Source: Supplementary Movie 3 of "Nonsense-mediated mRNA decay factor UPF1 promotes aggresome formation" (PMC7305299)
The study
The authors ask whether UPF1, a factor in nonsense-mediated mRNA decay, has a role in how cells handle misfolded polypeptides. These can collect in the aggresome, a perinuclear compartment without a membrane. CTIF is part of a complex that carries misfolded polypeptides there along microtubules.

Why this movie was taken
To follow single CTIF aggregates in live mouse embryonic fibroblasts after knockdown. Three panels, left to right: control siRNA, mouse UPF1 siRNA (mUPF1), mouse UPF2 siRNA (mUPF2). Green is GFP-CTIF, transiently expressed. Cells were given the proteasome inhibitor MG132 (under 2 h) and imaged by line-scan confocal microscopy, recorded every 100 ms; playback speed and total real time are not stated. Contrast was enhanced in the mUPF1 panel only, which enlarges its bright area, so brightness and bright-area size cannot be compared between panels. Scale bars are probably 5 µm, as in the matching figure. No structures are labelled in the frames.

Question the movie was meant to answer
How do individual GFP-CTIF aggregates move relative to the aggresome, and does this differ between the three siRNA treatments?

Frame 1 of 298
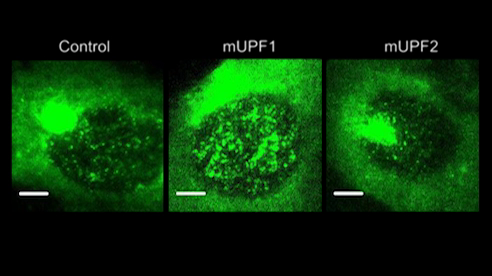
These fibroblasts are dealing with protein they cannot degrade. MG132 blocks the proteasome, so misfolded polypeptides accumulate and clump into small aggregates. From other work, CTIF links such aggregates through dynactin to dynein (PMC5467238), which carries them along microtubules toward the centrosome. They collect beside the nucleus as the aggresome, which sequesters potentially toxic protein and can later be cleared by autophagy. GFP-CTIF reports the carrier complex rather than the misfolded cargo itself. The experiment asks whether this delivery needs UPF1; UPF2, its partner in nonsense-mediated decay, tests whether losing another decay factor has the same effect.

In the control cell, CTIF has already concentrated into a compact, rounded mass against a dim oval region, probably the nucleus, so the mass is probably the aggresome. Small separate CTIF aggregates lie over or around that region, some close to the mass, and could be cargo awaiting delivery. The UPF2-depleted cell likewise has one juxtanuclear mass, more ragged in outline, with scattered puncta. In the UPF1-depleted cell, many puncta and clumps crowd the oval beneath a broad CTIF-rich area, but enhanced contrast prevents me from reading this as more aggregation or a larger aggresome. A single frame cannot show which aggregates are travelling; their paths must.

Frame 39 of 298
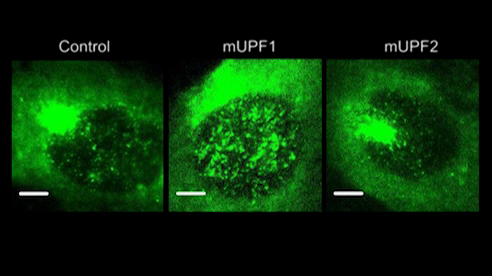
The control cell is already moving CTIF cargo to its aggresome. Small aggregates run in straight lines across the oval to the edge of the juxtanuclear mass, one covering 4-5 µm in little over a second if the bar is 5 µm and each frame is 100 ms. Diffusion would not give such straight, fast, mostly one-way travel, so motors are probably pulling cargo along microtubules. Dynein averages about 1.2 µm/s in HeLa cells (PMC13016606), so these runs are quick. The UPF2-depleted cell does the same: a punctum travels about 5 µm from the lower side of the oval to its mass. Both masses stay in place, as expected of an aggresome anchored near the centrosome. If the oval is the nucleus, runs across it put these aggregates in the thin cytoplasm above or below.

The UPF1-depleted cell instead holds most of its CTIF still. The elongated clump over the oval and its neighbours keep their places. Only near the lower margin does a fine punctum run, about 5 µm inward from the oval's edge, and it stops more than 10 µm short of the CTIF-rich area. Motor transport is therefore not abolished here.

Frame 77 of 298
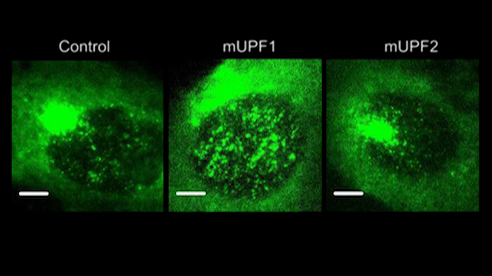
The contrast between the cells lies in how long individual CTIF aggregates stay put. In the UPF1-depleted cell, the elongated clump, a smaller clump across the oval and several puncta beside them keep nearly the same positions. The arrangement of CTIF over the oval correlates at about 0.9 with itself two seconds later, against about 0.8 in the control and 0.6 in the UPF2-depleted cell. That persistence points to confinement: aggregates may be tethered, caught in crowded cytoplasm or poorly coupled to moving motors.

In the other two cells, much of the turnover is directed travel. Control puncta move 3-4 µm toward the mass in a second or so, several of them along the same oblique path, as if sharing a microtubule or bundle. In the UPF2-depleted cell a punctum covers about 5 µm in under two seconds from the lower edge of the oval toward the mass. Not all cargo moves, however. A cluster low over the control oval stays in place, and so does a punctum just off the tip of the UPF2-depleted cell's mass, so stalling is not unique to UPF1 loss. Neither mass grows.

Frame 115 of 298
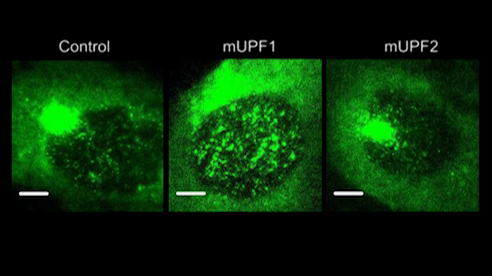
The UPF1-depleted cell holds its larger CTIF aggregates in place while a few fine ones travel, in the wrong direction for delivery. The elongated clump and the smaller one across the oval alter only slightly. Near the oval's lower margin, however, two puncta move obliquely along the same path toward the lower edge, away from the CTIF-rich area, one covering about 3 µm at roughly 1 µm/s. That speed suits a motor, so tracks and motors still work in this cell. Large assemblies may be trapped or tethered, or may not engage motors productively, and I cannot tell these apart.

In the control cell, delivery goes on: a punctum runs about 5 µm from the middle of the oval toward the mass in little over a second, then pauses about 3 µm short of it. Such pauses are normal in microtubule transport. In the UPF2-depleted cell, a punctum moves about 2 µm to the fringe of the mass. The control cell's low cluster stays put, so aggregate size or local tethering could explain part of the difference from the UPF1-depleted cell.

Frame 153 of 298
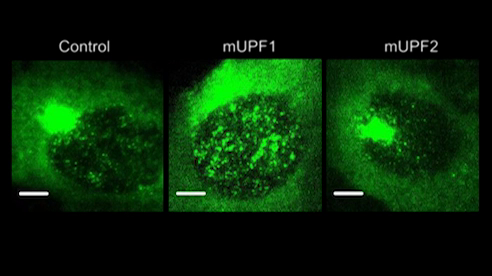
Control cargo completes its journey: the punctum that had paused short of the mass moves on and reaches its edge, and others follow along the same oblique path. The UPF2-depleted cell shows that this traffic is reversible. A punctum below its mass moves about 2 µm away, then turns and runs back toward it, as cargo does when opposing motors, probably dynein and a kinesin, both act on it.

The UPF1-depleted cell still holds its larger CTIF aggregates, and the elongated clump remains. A compact punctum just inside the oval stretches for about a second into a funnel that meets the CTIF-rich area, then draws back into a separate spot. Its body does not move inward, so this looks like a brief deformation, or a second small aggregate passing, rather than delivery. The enhanced contrast also widens the displayed aggresome, so touching its displayed edge need not mean touching the aggresome. At the lower margin of the oval, fine puncta run about 3 µm, one outward to the edge and one inward, so motion here has no shared direction. The control cell's low cluster still persists.

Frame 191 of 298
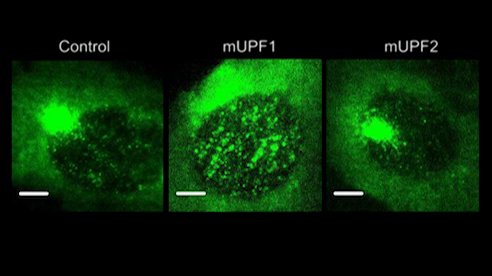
The UPF2-depleted cell delivers a CTIF aggregate to its aggresome within view. A bright punctum rests below the tip of the mass for nearly two seconds, then moves about 2 µm in under a second to the edge and merges with it. A neighbour closer to the tip does not move, so being near the mass is not enough; cargo probably also needs an engaged motor or a free track. In the control cell, a punctum leaves a resting place on the far side of the oval and runs about 5.5 µm to the fringe of the mass in roughly 1.3 s. The puncta fringing both masses are therefore, at least partly, arriving cargo.

In the UPF1-depleted cell, the punctum just inside the oval neither approaches nor joins the CTIF-rich area. The elongated clump also stays put, but gaps open and close within it, so it is probably a cluster of smaller aggregates held together or confined side by side. One fine punctum does travel, about 3 µm at nearly 2 µm/s, but toward the oval's lower margin, away from the CTIF-rich area. The control cell's low cluster begins to loosen.

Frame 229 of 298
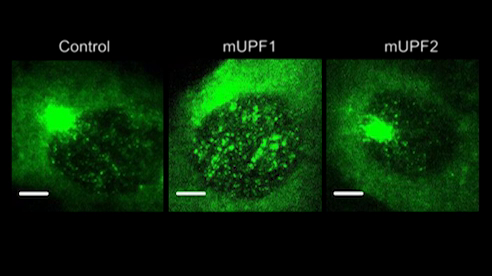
The control and UPF2-depleted cells keep sending CTIF cargo to their aggresomes. In the control, a punctum near the middle of the oval runs about 5 µm to the fringe of the mass in 1.2 s. In the UPF2-depleted cell, one crosses about 4 µm along the upper side of the oval in a second, pauses, and then reaches the fringe of its mass. The control cell's low cluster is meanwhile losing material: puncta leave it for the middle of the oval and its contrast falls by nearly half. An aggregate store that had looked fixed can therefore be dismantled, probably by motors pulling pieces away.

The UPF1-depleted cell keeps its larger CTIF aggregates confined, including a loose group of small puncta near the oval's upper edge, whose members shift against one another without dispersing. The compact punctum at the border also stays put. One fine punctum runs about 4 µm inward from the lower margin and stops far from the CTIF-rich area. Such moving puncta must lie in cytoplasm if the oval is the nucleus, but the immobile clumps could be inside it, where the nuclear envelope would block delivery whatever UPF1 does.

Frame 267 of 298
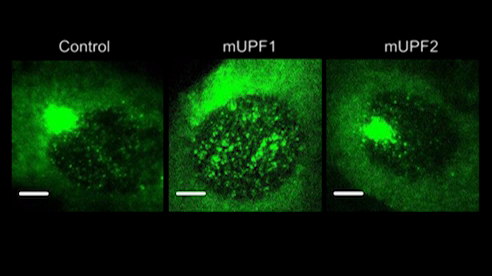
The control cell's low CTIF cluster comes apart. Its puncta move off about 3 µm along a curved strand toward the middle of the oval, and by the end little of the cluster remains. Its contrast falls far more than the cell's general loss of GFP signal, so bleaching is not the cause, although movement out of focus could add to it. Traffic in the UPF2-depleted cell runs both ways: one punctum travels more than 4 µm across the oval to the fringe of the mass in about two seconds, while another leaves the fringe and moves about 3.4 µm to the oval's upper edge. The aggresome border is thus a place of departures as well as arrivals.

The UPF1-depleted cell goes on confining its larger CTIF aggregates: the upper group, a lone punctum beside it and the elongated clump all keep their places. The border punctum turns from a compact spot into a hooked shape whose upper end at times seems to touch the CTIF-rich area, but its main body does not move inward, so this is probably neighbouring small aggregates shifting around a held one. At the lower margin a fine punctum runs about 3 µm inward and stops.

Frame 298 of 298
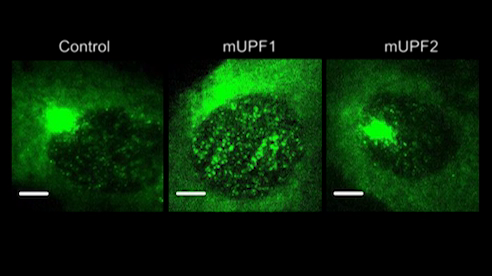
The control cell is still delivering CTIF cargo at the end: one punctum runs about 7 µm across the upper oval to the mass in 1.5 s. A punctum at the far edge of the oval, long held in place, now breaks loose and shuttles outward, back and outward again over several micrometres, so a stalled aggregate can regain motors. In the UPF2-depleted cell, a punctum travels nearly 4 µm toward the mass along the upper side, while another that had moved away below the mass turns back.

The UPF1-depleted cell confines its larger CTIF aggregates to the end. The elongated clump and upper group remain in place while their parts separate and close up again. The border punctum alternates between a hooked or ring-like outline and a compact spot, and finishes separate from the CTIF-rich area. Few fine puncta run.

Overall, inward runs dominate in the control, the UPF2-depleted cell has mobile cargo with a weaker inward bias, and the UPF1-depleted cell has mostly immobile aggregates and no clear bias. This would fit UPF1 helping CTIF cargo engage directed transport independently of decay with UPF2, but one cell per treatment and possible differences in aggregate size leave that unproven. All three bright areas shrink as GFP bleaches, so growth cannot be judged.

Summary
With the proteasome blocked by MG132, misfolded polypeptides accumulate, and the CTIF complex is known from other work to link them to dynein for transport to a perinuclear aggresome (PMC5467238). GFP-CTIF reports the carrier, not the cargo. At 100 ms per frame, as the clock in a companion movie suggests, the movie spans about 30 s.

In the control, CTIF aggregates run across the dim oval to the edge of the aggresome throughout, commonly 4-7 µm at 3-5 µm/s (frames 8-20, 156-169, 198-210, 277-292). The low cluster persists to about frame 150, then comes apart by about frame 250 as puncta run out of it. The UPF2-depleted cell also moves cargo: one punctum merges with the mass (frames 172-179), others arrive (48-66, 207-229), and some leave or reverse (about 133, 231-256).

In the UPF1-depleted cell, the elongated clump and upper group hold position throughout, their parts jiggling without dispersing. Fine puncta at the oval's lower margin do run 3-5 µm (frames 8-28, 173-200, 245-257), some outward, some inward, and none reaches the CTIF-rich area. No bright area grows; all shrink in display as GFP bleaches.

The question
The movie answers the question for these three cells. Control aggregates move mainly toward the aggresome: inward run segments over the oval outnumber outward ones about five to one. In the UPF2-depleted cell they are as mobile, but with a weaker inward bias, about two to one and less among the clearest runs. In the UPF1-depleted cell most aggregates are confined, and the clearest runs are few, with no consistent bias. The pattern over the oval still correlates at about 0.7 with itself after 29 s, against 0.2 in the other two. Motor-like runs still occur at about 1-3 µm/s, so UPF1 loss seems to reduce how often cargo engages directed transport rather than stop motors. Later papers report that UPF1 raises the frequency and fidelity of CTIF movement toward aggresomes (PMC10558514). One cell per treatment, aggregate size, crowding that hides small puncta, and the enhanced contrast all limit the comparison.

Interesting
First, control runs cross the dim oval in straight lines. If it is the nucleus, that cargo must travel in thin cytoplasm above or below it; a companion movie shows a filament network, probably microtubules, crossing a similar dim area. The immobile clumps of the UPF1-depleted cell could still be nuclear. I am confident of the runs, but not of the clumps' depth. Z-stacks with DNA and lamin markers would resolve it.

Second, the UPF1-depleted cell's clumps form roughly parallel oblique rows, clearest in frames 229 and 298, and the fine puncta at its lower margin run in a similar oblique direction. Stalled cargo may be lined up along microtubules, or clumps may collect in nuclear-envelope folds. I am moderately sure of the alignment and unsure of its cause. Tubulin and lamin imaging, with nocodazole treatment, would separate these.

Third, stalled cargo can restart. The control's low cluster is dismantled after some 15 s, and a punctum held at the far edge of the oval leaves after frame 266, yet a punctum beside the UPF2-depleted cell's mass never moves. Regulated release from tethers or chance motor capture could explain this. I am confident of the events, not the cause. Imaging labelled dynactin with CTIF would show whether motors arrive before each departure.

